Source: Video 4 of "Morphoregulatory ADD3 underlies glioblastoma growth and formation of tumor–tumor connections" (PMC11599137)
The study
The authors ask whether ADD3 (adducin-γ), an actin-associated protein, influences the shape and behaviour of human glioblastoma stem cells. They raise or remove ADD3 in the Onda-11 cell line, grown serum-free on laminin, and sort cells into four shape classes: nonpolar, flat polar, circular multipolar (small, rounded, many short protrusions) and elongated.

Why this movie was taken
It belongs to live imaging that follows individual cells between and around divisions. The cells were co-transfected with GFP and an ADD3-overexpressing plasmid; the featured cell is classed as circular multipolar. Green is GFP, which shows the shape of transfected cells; ADD3 itself and untransfected cells are not visible. Single panel, confocal, 20x; z-stacks of 18-20 µm were taken every 30-40 min for about 60 h, starting 48 h after transfection, and movies were made from maximum projections. The clock is hh:mm:ss; usable frames run from 07:20:00 to 53:46:40. Scale bar 50 µm.

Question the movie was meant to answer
What happens to the shape of an ADD3-overexpressing cell and any progeny over time, particularly in relation to mitosis?

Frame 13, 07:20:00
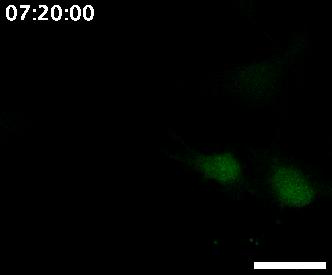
These glioblastoma stem cells hold their shape by balancing a contractile actin cortex, which rounds the body, against laminin-bound integrin adhesions and protrusions of actin and microtubules, which spread and stretch it. Adducins such as ADD3 are known from other cells to cap actin filaments and tie them to spectrin beneath the membrane, so extra ADD3 could stabilise the cortex and change how many protrusions a cell keeps. Mitosis is a stringent test: adherent cells usually retract and round up to divide, then daughters must rebuild their shape or adopt a new one. Co-transfected GFP fills the cytoplasm and outlines the cells, but it only implies that they carry the ADD3 plasmid, and it does not report how much protein they make.

About 55 hours after transfection, two cells express GFP strongly and a third, above them, only weakly, probably reflecting unequal plasmid uptake or expression. The two bright cells have compact bodies roughly 25-30 µm long. One tapers into a faint process pointing away from its neighbour, so it is still polarised; the other is oval with barely detectable extensions. Neither is rounded like a mitotic cell, so both are probably in interphase. Thin protrusions may be too dim to see, so neither can be firmly classed as circular multipolar yet.

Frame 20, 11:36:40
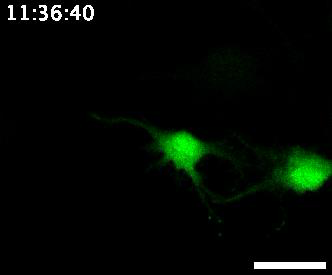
The cell that tapered earlier is now migrating and becoming multipolar, without entering mitosis. Its body has moved about 30 µm toward its long process, which probably serves as a leading process: actin at the tip and laminin adhesions would pull, while myosin draws the body after it.

Around the body, short, fine protrusions came first. By 11:00 one on the underside had thickened, and it now splays into thin ends. This suggests that exploratory actin spikes are tried and a few consolidated, probably by microtubules entering them. The roughly 50 µm leading process still makes the cell asymmetric, so it fits circular multipolar only partly.

The second cell moved the opposite way and extended a process back to its neighbour's; whether they touch or merely overlap is unresolved.

Both cells accumulated GFP while the weak cell did not brighten, arguing against a simple imaging-gain change. Brighter filling also reveals thin processes that may already have existed, and no control here ties this remodelling to ADD3.

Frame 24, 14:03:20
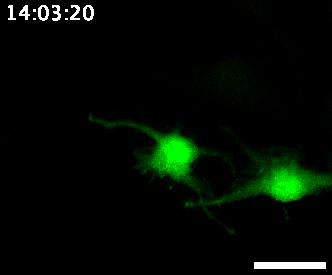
The second cell is now polarising along one axis and migrating back toward its neighbour, reversing its earlier direction. Its process stalled near the neighbour's lower process until 12:50, then grew about 20 µm in just over an hour, crossing it by 13:26. The body followed by roughly 15 µm over the whole interval, while the process thickened at its base and a broad extension remained on the opposite side. Actin-driven tip growth, with microtubules and cytoplasm filling the shaft behind, probably explains this. Crossing without visible recoil argues against strong contact repulsion, although the processes may lie at different heights.

The first cell has slowed, shifting less than 10 µm toward a fringe of short protrusions. Its long process kept its tip nearly fixed and its lower process ends in a small bulb, so the long process now looks more like an anchor than the advancing leading process I proposed. The body is rounder, closer to circular multipolar, but the retained processes argue against mitotic rounding. Neither cell has divided.

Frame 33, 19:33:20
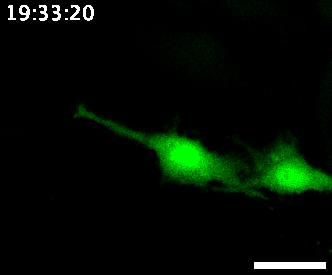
The first cell is switching from a round, many-protrusion form to an elongated one without dividing, so the near-circular multipolar state was transient. It stayed compact until about 15:53, then cytoplasm broadened the base of its long process and the body lengthened along that axis. The fringe of short protrusions had largely gone by 19:33. The process straightened, consistent with tension, and its tip drew back slightly by 18:20 before advancing about 15 µm and splaying. It is therefore not just a fixed anchor; actin growth has probably resumed there.

The cell also gives up its other long extension. The lower process reached about 60 µm by 16:30, then straightened and shortened, and by 18:56 it had merged with a spreading sheet. Losing this second pole as the first one fills is what turns a multipolar outline into an elongated one, perhaps because the two compete for cytoplasm and microtubules.

That thin sheet, on the side facing its neighbour, gradually filled the gap between processes, mostly after 17:06, probably a lamella spreading by branched-actin assembly. The second cell's process first broadened into a faint veil, then shortened. Their overlap makes ownership of the sheet uncertain, and shows no clear mutual avoidance. Both bodies moved less than about 10 µm, so this was mainly reshaping, not migration.

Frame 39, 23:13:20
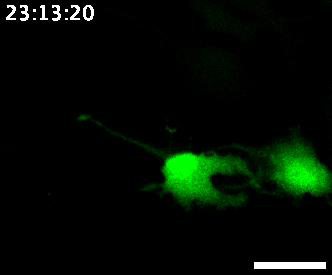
The first cell is reversing its polarity: it withdraws from its long process and spreads toward its neighbour, so the elongation I described last time did not last. By 20:46 cytoplasm had left the base of that process and the short fringe had returned. The process then thinned to a thread while its tip moved only about 5 µm, as expected if myosin pulls cytoplasm back into the body while adhesions hold the tip. An upper protrusion grew until about 22:00, then collapsed, leaving a small remnant that may still be tethered.

On the neighbour's side, a spike became a broad, blunt lower arm, and part of the thin sheet condensed into a thicker upper arm around a widening gap. The brightest, probably thickest and nucleus-containing part now sits at the smooth opposite edge, a front-rear arrangement. Yet the body shifted less than about 10 µm, so polarisation precedes any sustained migration. Advancing arms argue against mitotic rounding. The second cell stayed compact.

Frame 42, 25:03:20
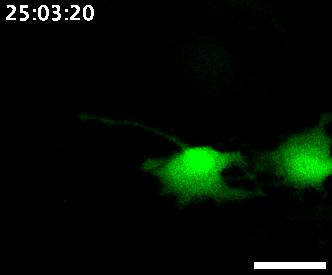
The first cell now follows its polarity with movement: the bright, probably nucleus-containing part advances steadily about 12 µm toward its neighbour, near 6 µm per hour. The lower arm extends a similar distance by 24:26, then pauses, while the upper arm narrows and shortens. Traction by the lower arm, with myosin drawing the nucleus forward, could explain this.

The polarity is weak, though. A rear spike is lost by 23:50, but another emerges nearby by 24:26 and broadens over a spreading margin, so the cell body is becoming more multipolar. The old long process keeps its tip nearly in place and lengthens by roughly 10 µm as the body leaves, yet it bows instead of straightening. It is probably paying out membrane and cytoskeleton under low tension, or is pinned along its length.

The second cell briefly smooths its upper margin, then becomes angular and extends an arm away from its neighbour. Neither cell shows sustained mitotic rounding.

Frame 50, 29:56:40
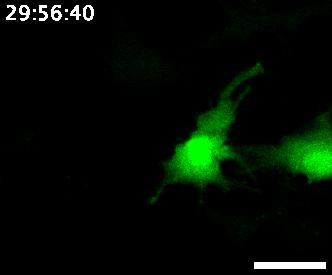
The first cell abandons its advance toward its neighbour and builds a new dominant process at right angles to it, becoming elongated again without dividing. A blunt knob appears above the nuclear region by 26:53, joined by a neck too thin or dim to see. It lengthens at about 20-30 µm per hour, forks by 28:06, then slows at roughly 60 µm as cytoplasm fills its base. That later continuity makes a separate overlapping cell less likely.

The old long process starts shortening between 25:40 and 26:53, straightening as it goes, and is lost by 29:56. Its tip adhesion probably failed, and the timing suggests that processes compete for membrane and microtubules. The lower arm thins to a thread, so its presumed traction was not sustained. The body narrows and its bright centre shifts about 10 µm toward the new process, while a thin tail extends opposite.

The weakly labelled cell travels about 50 µm, so the first cell's restless reshaping yields comparatively little displacement.

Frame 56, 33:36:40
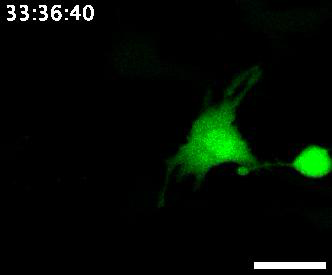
The second cell is probably entering mitosis: after hours of being spread, it becomes a smooth, bright sphere about 25 µm across. Its broad veil begins to withdraw after 31:46 and the body turns angular, but the decisive rounding falls between 33:00 and 33:36. This fits mitotic rounding known from other cells, where adhesions disassemble while RhoA-driven myosin tension and osmotic pressure round the cortex. The GFP probably brightens because the cell becomes thicker. Detachment or early death could look similar; only a division would settle it.

Its process is not fully retracted: a thin thread, probably a retraction fibre or a drained process, runs to a small bulb beside the first cell, likely trapped cytoplasm at a surviving attachment.

The first cell stays in interphase shape. Its new process stops advancing, and its shorter branch grows to meet the longer one's tip, forming a loop. The nuclear region shifts about 15 µm back toward its neighbour and dims as the body flattens into a multipolar triangle, so the elongation was again transient.

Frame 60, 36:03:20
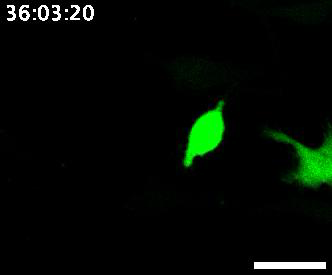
The second cell has completed division, confirming the mitosis I inferred and ruling out death or simple detachment. It stays spherical through 34:50, while the thread to its old attachment breaks into faint beads and the bulb disappears. By 35:26 two rounded cells meet along a narrow dark cleft, consistent with late cytokinesis, when a contractile actomyosin ring has separated the cytoplasm. Within about 37 minutes, at least one daughter flattens, dims and extends an arm roughly 25 µm long, with other short projections. Falling cortical tension and renewed laminin adhesion probably permit this. The arm does not follow the mother's old thread, so it was not simply rebuilt along that track.

The first cell is now probably entering mitosis. It first draws in its lower tail and becomes oval, then contracts abruptly after 35:26 into a bright, thick spindle with two stubs. A faint thread toward its former loop is probably a retraction fibre. The residual poles mean rounding is incomplete, and only division would confirm it.

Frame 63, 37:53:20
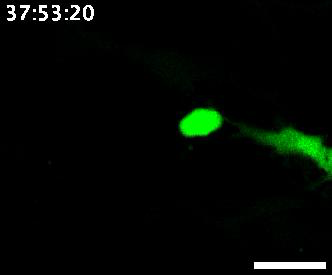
The first cell completes mitotic rounding. Between 36:03 and 36:40 it draws in both stubs and becomes a smooth sphere about 21 µm across, which fits rising cortical tension after adhesions are released. It then lengthens to about 25 µm by 37:16 and nearly 30 µm by 37:53, along an axis clearly tilted from its former poles. This could be anaphase elongation or two daughters pressed together, with the saturated GFP hiding a cleft. No furrow is visible, so early respreading without division remains possible.

The visible daughter of the second cell polarises toward this rounded cell. Its arm grows about 20 µm by 36:40, then slows and stalls at the rounded cell's edge, where contact is unresolved. Cytoplasm then broadens the base, the body follows by roughly 15-20 µm, and the distal arm thins to a thread. Actin-driven extension followed by myosin pulling the body forward probably explains this order. The daughter thus becomes elongated within about two and a half hours of cytokinesis.

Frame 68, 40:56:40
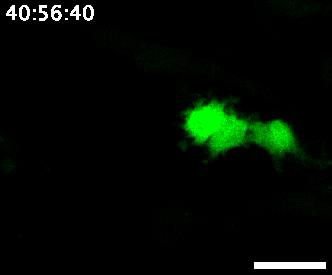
The first cell divides, and its daughters respread into different shapes. The lengthening I noted at 37:53 was probably not anaphase, because the cell shortens again by 38:30. A waist appears only at 39:06, roughly two and a half hours after full rounding, and by 39:43 a narrow neck joins two lobes, as expected when an actomyosin ring closes. A smaller, dimmer swelling bulges from one pole at 39:06, is pinched into a separate lobe about 10 µm wide at 39:43, and merges back by 40:20. Its polar position, dimness and return fit a large bleb that releases cortical pressure while the ring closes; a failed three-way division is less likely but not excluded, because chromosomes are unlabelled.

By 40:56 one daughter remains thick and rounded with a fringe of short spikes, fitting circular multipolar. The other has flattened toward the second cell's daughter and dimmed. Spreading probably explains this, although saturation could hide unequal GFP inheritance.

The second cell's daughter continues about 20 µm toward them. Its thin arm becomes a broad, short lamella and its body compacts, so its elongated shape was transient too.

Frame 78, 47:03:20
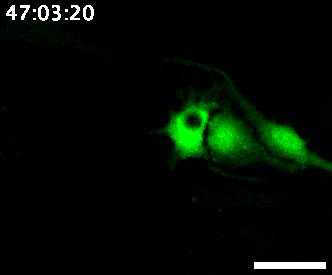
The first cell's two daughters settle into different shapes. Their brightness becomes similar around 42:10, then diverges again as one thickens, which supports spreading and thickness, rather than unequal GFP inheritance, as the main cause of the earlier contrast. Branched protrusions sprout along their upper margin until about 42:46, then mostly withdraw. One daughter stays compact with short spikes, fitting circular multipolar, while its sister flattens into a smooth fan. By 45:13 a narrow cleft marks them as separate cells, making a failed division unlikely.

The compact daughter also encloses a sharp GFP-free disc about 11 µm wide. A notch at its upper edge at 44:00 is ringed by cytoplasm by 45:13, then stays stable. It could be a giant vacuole, or arms closing round a gap or an unlabelled cell; a nucleus is less likely, because GFP usually enters it.

The second cell's daughter becomes elongated again. Its upper process, bent and very thin toward its tip, reaches roughly 90 µm along its length by 47:03, and its opposite process thickens, probably as microtubule-supported growth stabilises both poles. Shape therefore diverges between sisters, but this movie alone cannot tie that to ADD3.

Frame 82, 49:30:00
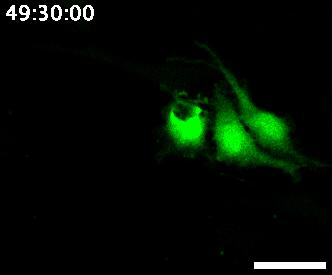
The second cell's daughter starts moving along its elongated axis toward its upper process. Cytoplasm thickens that process's base while the rear process thins to a thread, and the body advances about 15 µm. At the bend, a stub visible by 48:53 extends roughly 20 µm by 49:30, straight along the shaft, while the older side branch stays thin. A new actin-driven tip has probably taken over as leader.

The flattened sister narrows into a more polarised form with an upper extension and a consolidated lower arm. The cleft from its compact sibling widens to about 10 µm, mostly after 48:53, so the sisters are separating.

The compact daughter's GFP-free disc keeps its size but now bulges from the upper edge of a cup-shaped body. The cytoplasm capping it thins to a dim line after 48:16, still traceable round the disc at 49:30, with bright fragments just beyond it. The stable size and unbroken rim argue against a collapsing vacuole and against the gap simply reopening; an intact vacuole or an enclosed unlabelled cell both fit. The fragments could be retracting protrusions or early damage, and mitosis is unproven.

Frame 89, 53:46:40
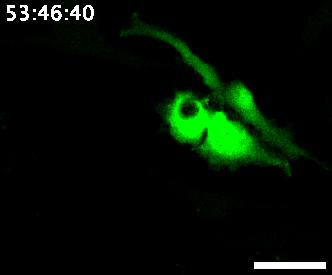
The second cell's daughter completes a two-step move: process first, nucleus after. Its leading tip advances nearly 40 µm between 50:06 and 51:20, then slows, while the older side branch disappears. Only then does the bright, probably nucleus-containing part travel about 25 µm into the process, mostly after 51:56. Cytoplasm swells the shaft ahead of a dim neck, resembling the saltatory movement of migrating neurons, in which a swelling of the leading process precedes nuclear movement (PMC7490296), and the tip finally forks.

The flattened sister keeps its upper extension until about 51:56, loses it by 53:10, and thickens into a bright, compact body. It closes most of the cleft, so the separation I inferred at 49:30 did not last. Its lower arm argues against full mitotic rounding.

The compact sister's rim stays thin over the disc, faintest around 51:56, then thickens again by 53:46 while the disc remains roughly 11 µm wide. Vacuole collapse or progressive damage therefore looks unlikely. A stable vacuole or an enclosed unlabelled cell both remain possible. It keeps short spikes without dividing again, closest to circular multipolar; this movie alone leaves ADD3's role unproven.

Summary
These glioblastoma stem cells continually rebalance cortical contraction against laminin adhesion and protrusion. ADD3 could shift that balance by stabilising cortical actin, but GFP shows only shape. From 07:20 to 33:00, both bright cells remodel without dividing. The first moves from polarised towards multipolar (11:36-14:03), elongates as it loses its second long process (19:33), reverses polarity (23:13), then elongates along a new axis (29:56). Processes are repeatedly extended, filled with cytoplasm and withdrawn, probably through competing actin growth, microtubule support and myosin pulling.

Mitosis interrupts this cycle. The second cell rounds by 33:36 and shows a cleft by 35:26; the first rounds by 36:40 and narrows at its waist from 39:06. Respreading then starts within about an hour, as expected when cortical tension falls and adhesions re-form. The second cell's visible daughter elongates, compacts, then elongates again and migrates by 53:46. The first cell's daughters differ: one stays compact with short spikes, while its sister flattens and later thickens into a compact body with a lower arm.

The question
Partly answered. The first cell, presumably the featured one, loses its shape at mitosis, and its daughters do not both return to one form. One stays closest to circular multipolar from 40:56 to 53:46; the other becomes a smooth fan by 47:03, then a compact cell with an arm. The second cell's visible daughter ends elongated (53:46). Division therefore accompanies new, divergent shapes among progeny. Yet 19:33, 23:13 and 29:56 show equally large changes without division, so mitosis is not required for switching. In the companion circular multipolar control movie (Video 1), most daughters keep compact, spiky bodies, which makes the restlessness here look unusual; but one control daughter also stretches a broad process about 50 µm long, for a few hours. With two mothers here, one second-cell daughter not followed, few control cells and no ADD3 readout, the behaviour fits an ADD3 effect without proving it.

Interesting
1. The compact daughter holds a GFP-free disc, about 11 µm wide, from about 45:13 to the end. Its capping rim thins to a faint line between 48:53 and 51:56 and then thickens, while the disc keeps its size. It could be a giant vacuole or an enclosed unlabelled cell, as in the large vacuole round the inner cell in entosis (PMC10907354); confidence in either is low. Membrane and nuclear dyes, fluid-phase dextran and full z-stacks would distinguish them.

2. The second cell's daughter advances its process first (50:06-51:20), then its bright, probably nucleus-containing part, behind a cytoplasmic swelling. This resembles the saltatory movement of migrating neurons (PMC7490296). I am fairly sure of the order, less of the mechanism. Nuclear and centrosome markers with myosin II or dynein inhibition would test it.

3. Mitosis looks slow in the cells given ADD3. From rounding to a visible cleft or waist takes about 1 h 50 min and 2 h 26 min here, and about 2 h 15 min in another ADD3-overexpressing cell (Video 5), against 37-73 min in the three control divisions that can be timed from a spread or polarised shape (Videos 1 and 3). Loss of adducin-1, a relative of ADD3, yields multipolar spindles in other cells (PMC6073210), so excess ADD3 might delay spindle assembly or furrowing; phototoxicity and GFP saturation hiding an early furrow are alternatives. Confidence is moderate in the difference, low in its cause, with six divisions sampled every 37-45 min. The polar lobe at 39:06-39:43 is probably a bleb. Histone and tubulin reporters, imaged faster in GFP-only and ADD3-overexpressing cells, would test it.

